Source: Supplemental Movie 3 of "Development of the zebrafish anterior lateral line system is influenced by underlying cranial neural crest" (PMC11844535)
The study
The authors film the lateral line system, a set of water-flow sense organs (neuromasts) and their nerves, developing in the zebrafish head, and test whether cranial neural crest cells have a role in it.

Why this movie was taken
It is part of the basic description of normal development. A living, anaesthetised embryo, apparently without drug treatment, is seen from the side, anterior left. cldnB:GFP (yellow) labels membranes of lateral line cells, other placode-derived cells and epithelia. If this is Movie 3, the fish also carries sox10:NTRmCherry in neural crest (not shown), and frames are maximum projections from light-sheet volumes taken every 10 min, starting at 33 h post fertilization. Single panel; no printed clock or scale bar.

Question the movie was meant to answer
How do the labelled lateral line cells above and below the eye and near the otic vesicle change in position and arrangement over time?

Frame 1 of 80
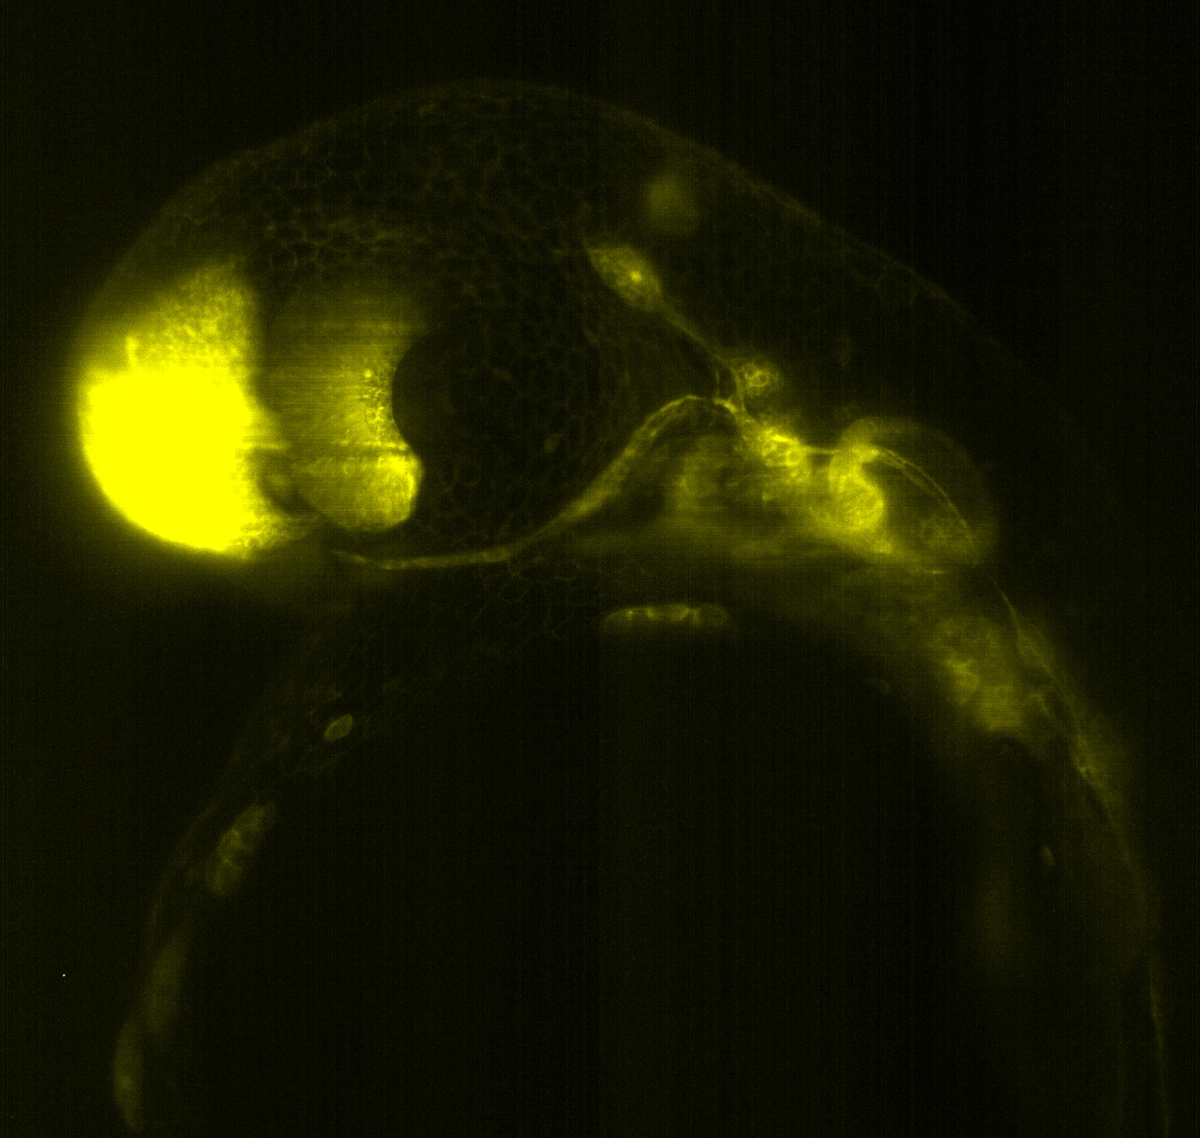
The zebrafish head is laying down its anterior lateral line, a set of water-flow sensors called neuromasts. From other work, cranial placodes beside the ear produce both the sensory neurons and the primordia that lengthen or migrate over the head. Groups of these epithelial cells gather into rosettes and mature into neuromasts with hair cells and support cells, while the nerves connect them to the hindbrain. The study asks whether neural crest helps; this movie, apparently untreated, follows normal patterning.

At the start, probably about 33 hpf, outgrowth is already well under way. cldnB:GFP outlines two arms leaving a cell cluster between eye and ear, probably ganglion and placode-derived tissue. The upper, supraorbital arm ends behind and above the eye in a compact group with a bright centre, which suggests membranes converging in a rosette. The lower, infraorbital arm is a thin, continuous cord that has passed beneath the eye and tapers toward the snout, with no clear neuromasts along it. A small ring of cells near the arms' junction may be another forming organ. The otic epithelium is labelled, and a thin strand behind the ear probably belongs to the posterior line. Polygonal skin cells cover the eye. Intense signal in the forebrain and nasal retina is separate from the lateral line.

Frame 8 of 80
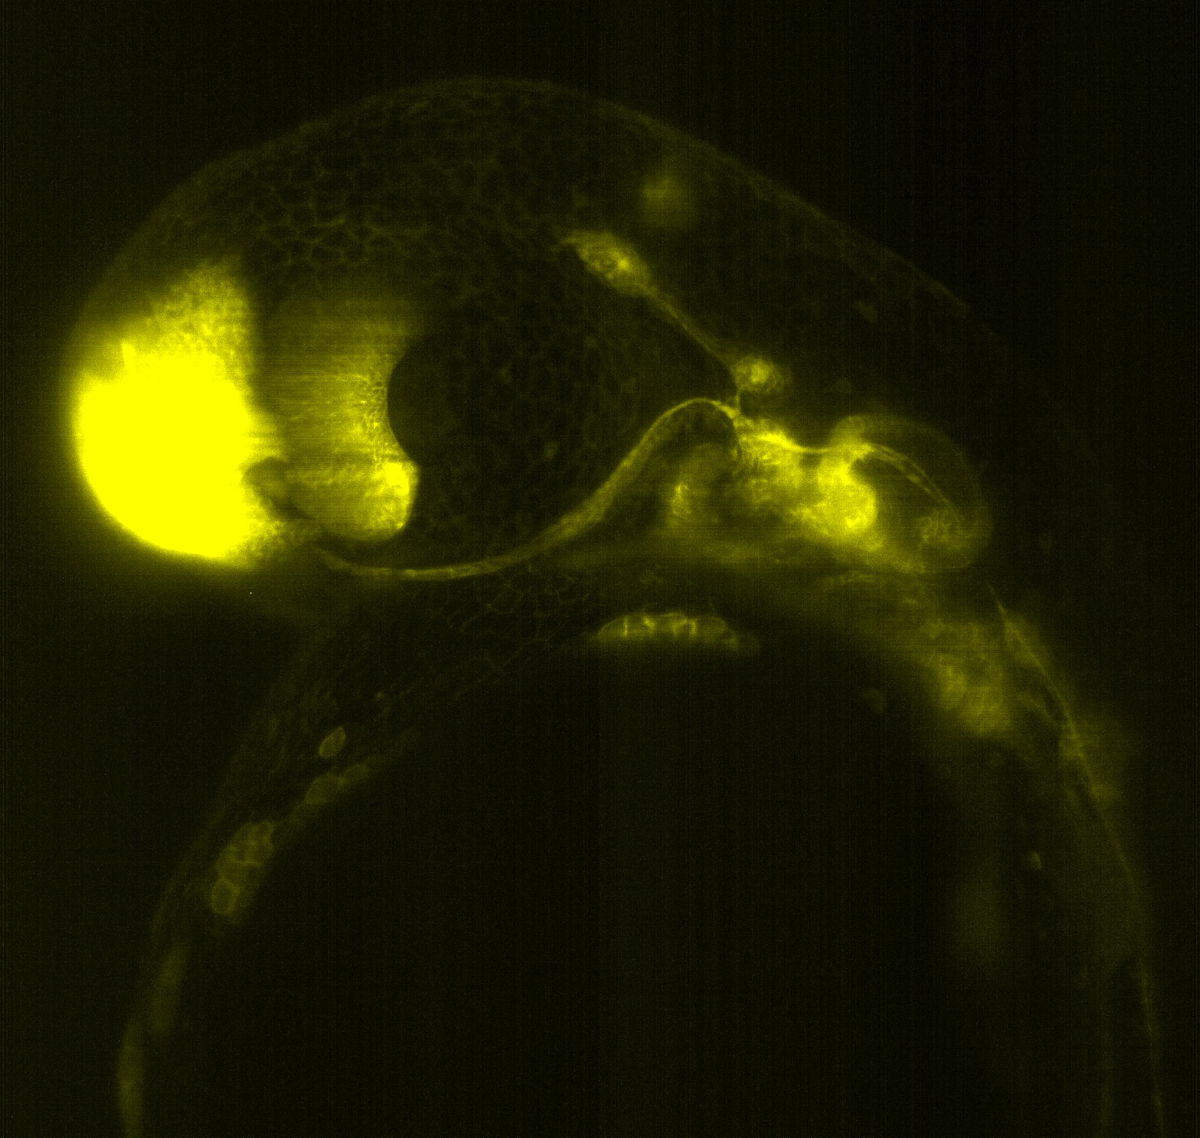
The supraorbital primordium is advancing as a cohesive group while staying tied to the ear-side cluster. Over about 70 min, if frames are 10 min apart, its narrow leading tip creeps forward over the eye, further than the slight drift of the head, and the cord behind it lengthens. The bright centre moves forward too, covering about two-thirds of the tip's distance, so the body of the group travels and does not merely send out a point. The cells probably crawl collectively, leaving connected cells in their wake, although cell rearrangement or growth could also stretch the cord. The bright centre dims only slightly against its surround as the group draws out, which keeps a rosette within a moving primordium possible; it is not yet a settled organ.

The infraorbital arm gains a little length as its tip bends up around the front of the eye. Its cord bows slightly lower beneath the eye, perhaps because the head is reshaping, and still shows no separate organs. Near the junction, the ring of cells has become a denser knot, consistent with cells packing into a neuromast precursor, though membranes alone cannot establish that fate.

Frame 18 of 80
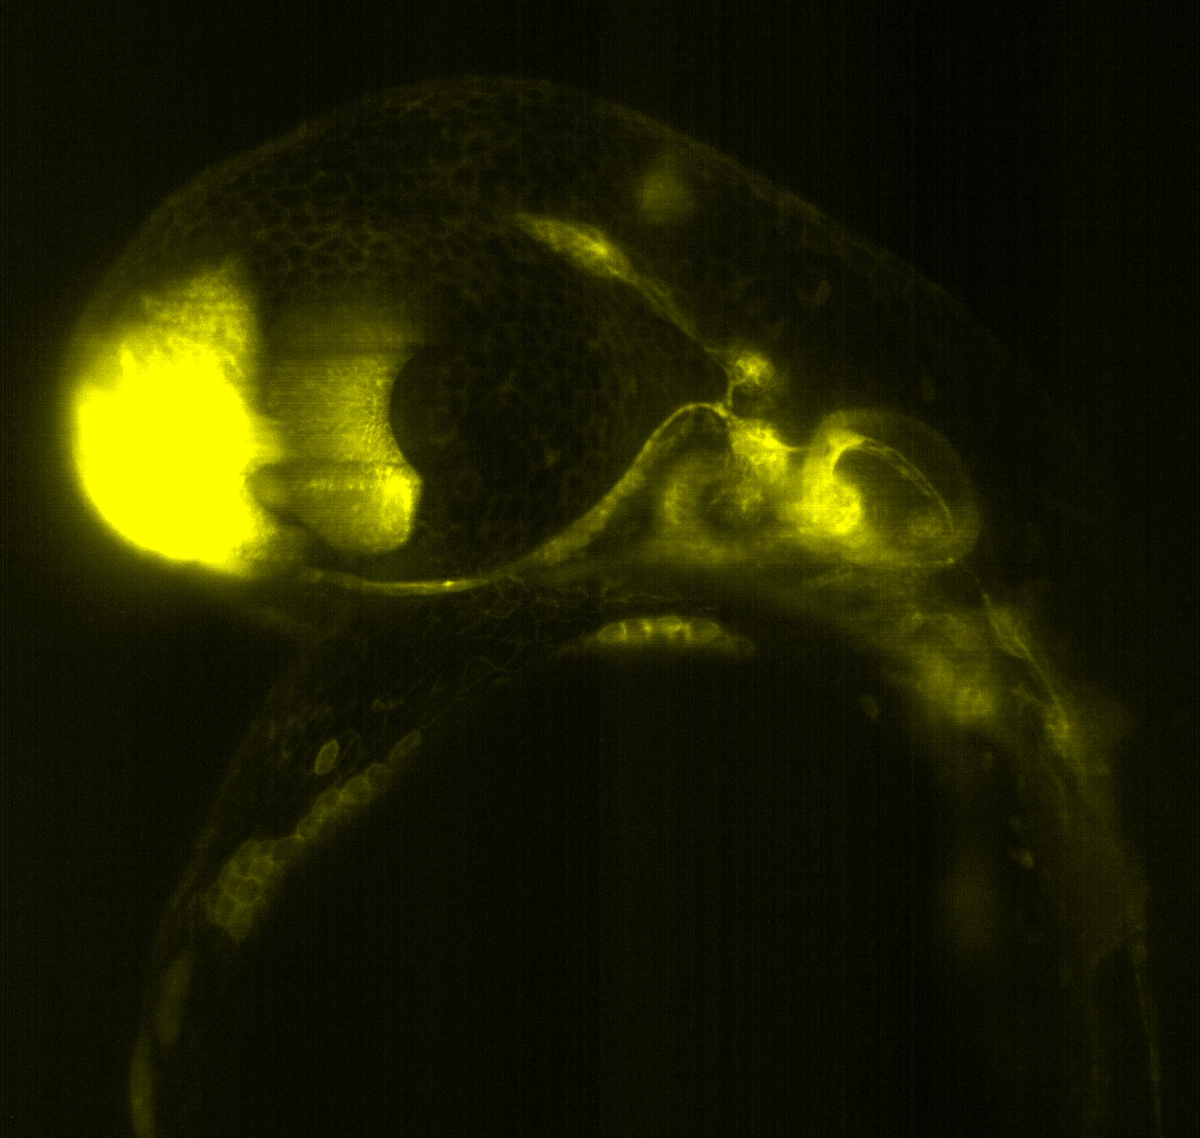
The supraorbital primordium keeps migrating, and it now stretches as it goes. If frames are 10 min apart, over roughly 100 min its pointed front advances steadily above the eye, while the bright core behind it covers about two-thirds of that distance. The leaders probably pull ahead of cells that are slowing or packing together, although intercalation could also lengthen the group. Just behind the core, the cord has become broader and looser, with separate strands, as if the primordium is leaving cells in its wake. No distinct organ has been deposited there yet.

The knot near the junction stays put and sharpens into a bright centre with a dimmer surround. Its clear stalk rises from the junction and is shared with the supraorbital cord: the two part at a small fork just below the knot. The sharper centre strengthens the idea of a rosette, in which apical membranes gather at a focus, though hair-cell fate remains unproven.

The infraorbital cord is still continuous and sags slightly further. A small cldnB:GFP focus brightens beneath the eye late in the interval, perhaps from local membrane packing. The front end is hard to follow beside the intense nasal signal, so further extension is uncertain.

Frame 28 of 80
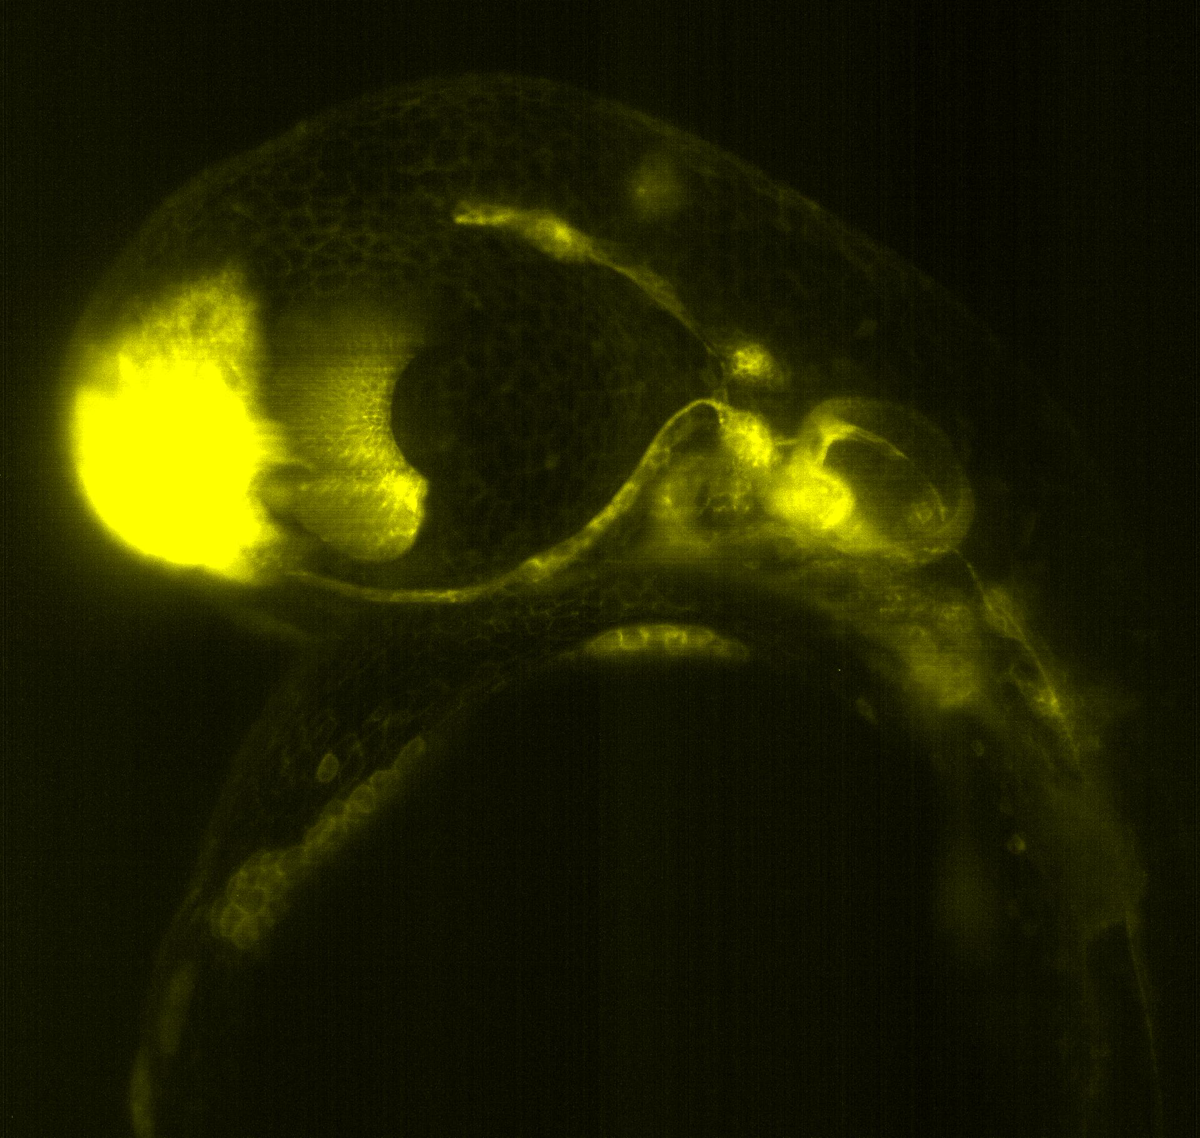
The supraorbital primordium is beginning to divide into a moving front and a part left behind, the arrangement expected if it deposits organs as it travels. Over roughly 100 min its tip advances steadily above the eye, while the bright core covers only about half that distance, so the leading end becomes a slim, brighter extension. The loose cells behind the core barely move and now form a distinct swelling, joined to the core by a narrower neck. In the posterior lateral line, slowing trailing cells settle as proneuromasts; this swelling may be one, but it shows no clear rosette yet.

The knot near the junction stays in place with a compact bright centre, while its stalk thins and fades, perhaps as cells leave it or stretch.

The infraorbital focus noted earlier beneath the eye was transient. A more lasting thickening appears farther back, where the cord curves under the eye, possibly through local cell packing. Organ formation there remains unproven, and the cord is still continuous.

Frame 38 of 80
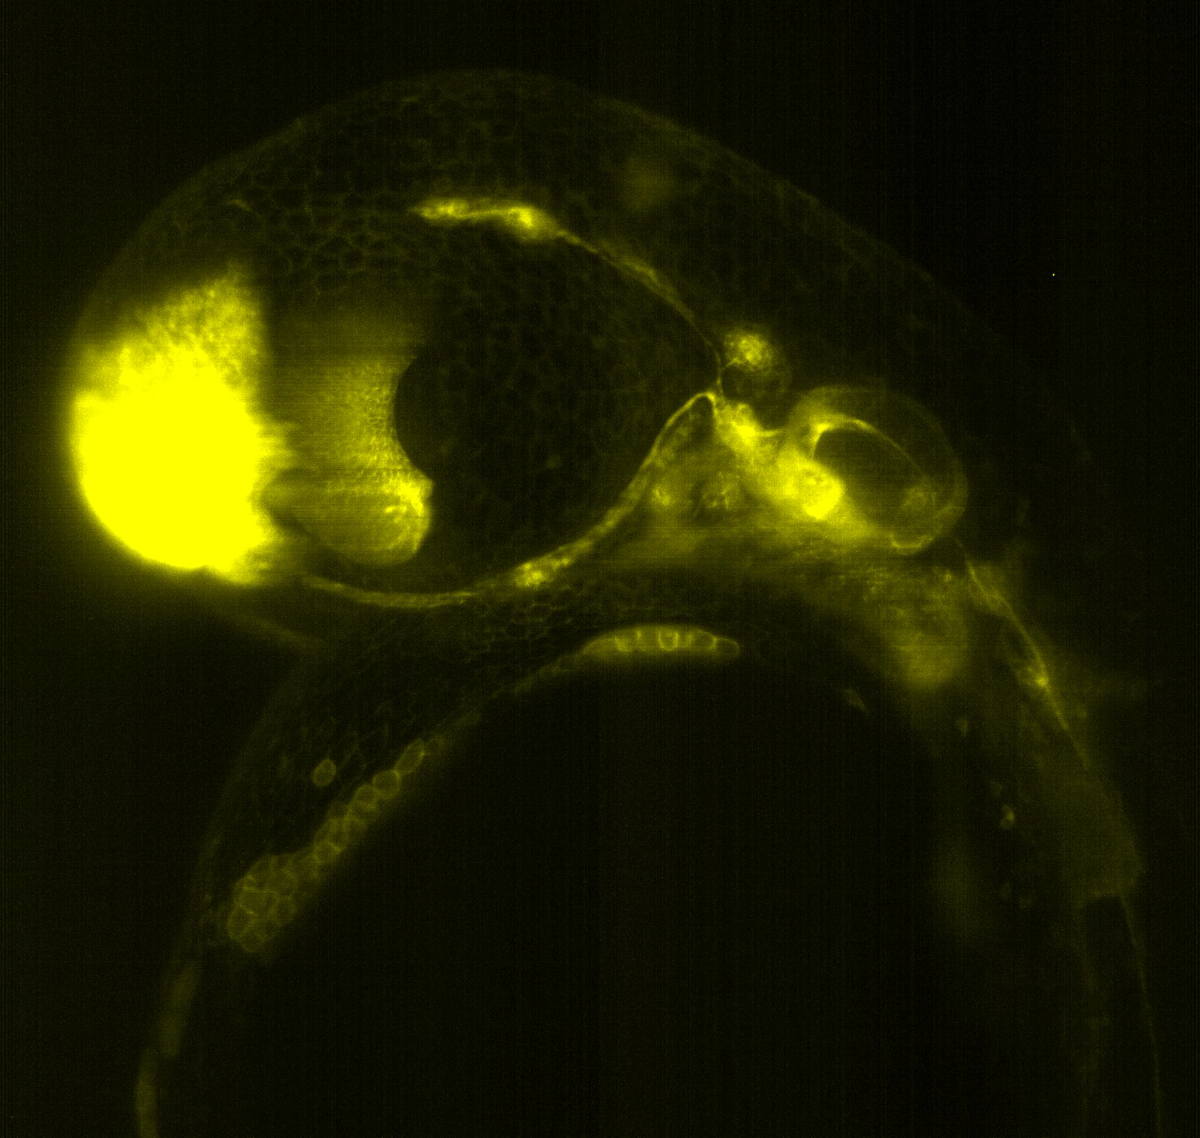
The supraorbital primordium is still migrating, but its rear now nearly keeps pace with its front. If frames are 10 min apart, over roughly 100 min the bright core moves steadily forward and covers most of the distance gained by the tip, whose advance seems quicker early on. The leading extension has brightened into a second focus ahead of the core, so the group may be organising two clusters, although membranes crowding within a slim strand would look similar.

The cells left behind stay near their earlier position while the neck joining them to the core lengthens, supporting deposition. They remain a slender, loose spindle and have not compacted, so calling them a proneuromast is still premature.

The infraorbital thickening beneath the eye persists and becomes a brighter, tighter focus, consistent with local packing into an organ precursor within an unbroken cord. Near the junction, the knot keeps its bright centre and dimmer surround. A fine thread now ties it to the supraorbital cord just above the junction, perhaps a cell process or stretched cells.

The labelled line behind the ear, probably the posterior line, carries a compact bright focus as well, so cells are probably packing together behind the ear too.

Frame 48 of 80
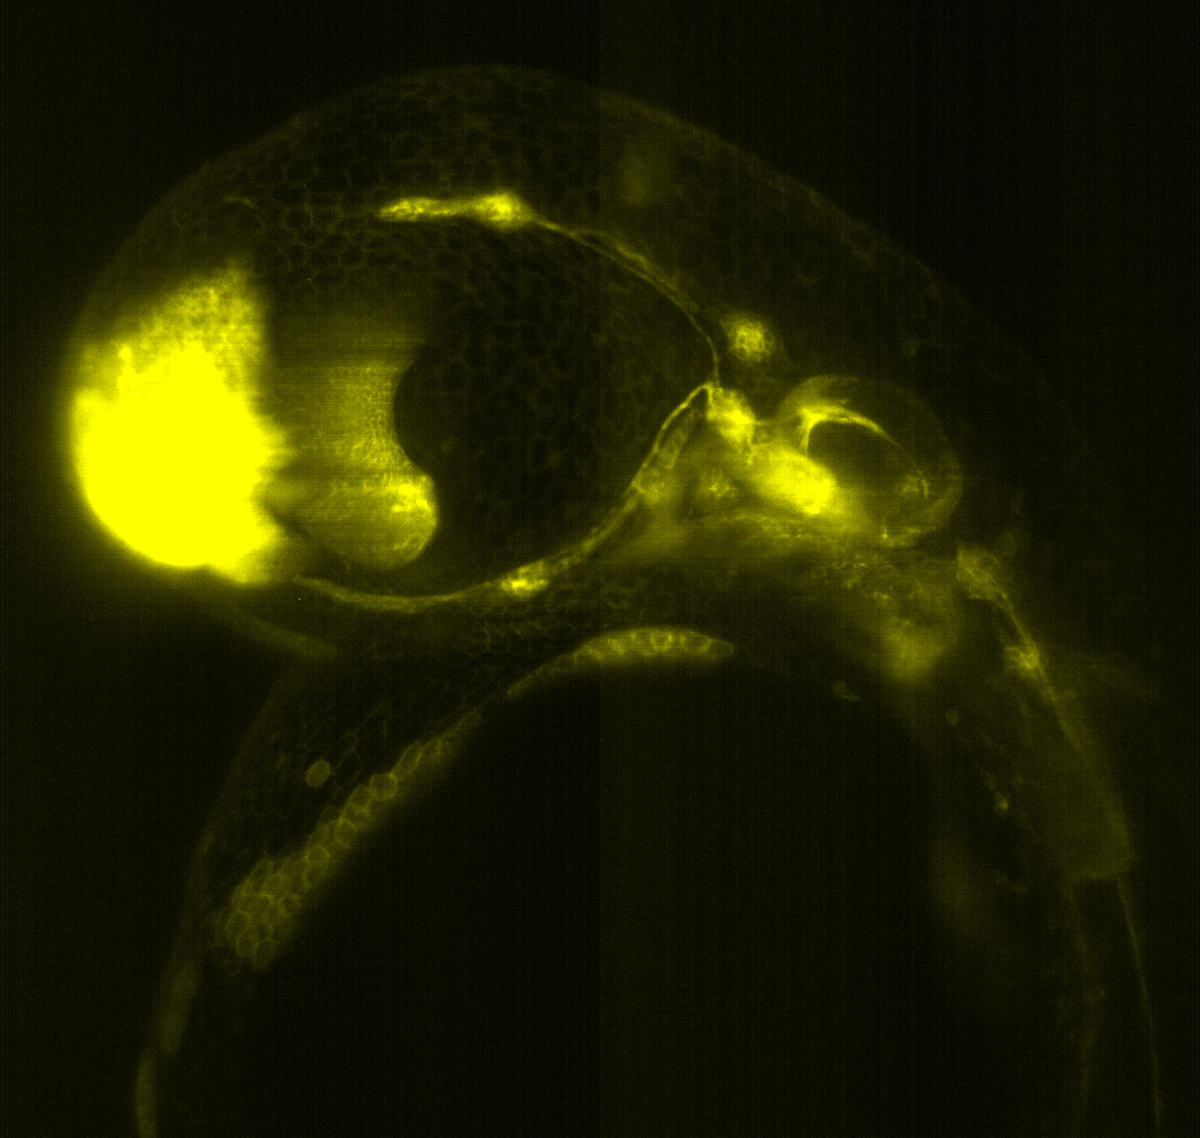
The supraorbital primordium is still migrating but slowing. If frames are 10 min apart, its tip gains about a third less ground over these 100 min than over the previous 100. The rear focus follows almost as far and stays bright and compact, so the group advances nearly as a unit, perhaps as its cells begin to settle.

The spindle behind it has thinned into fine, parallel strands instead of rounding up. This weakens the earlier idea of a deposited proneuromast: these may be stretched connecting cells, like the interneuromast chains of the posterior line, possibly beside a nerve, which this membrane label cannot confirm.

The infraorbital focus becomes a tighter, brighter clump, strengthening the case for local organ assembly within the cord. It also creeps a little toward the snout while the skin just below it hardly moves, so its cells may be condensing and travelling at once. Nearer the junction, the cord resolves into a thin edge and a broader strand with visible cell outlines. The knot above the junction is now a rounded cluster with a bright centre; its thread to the supraorbital cord is faint but still present, so it remains connected.

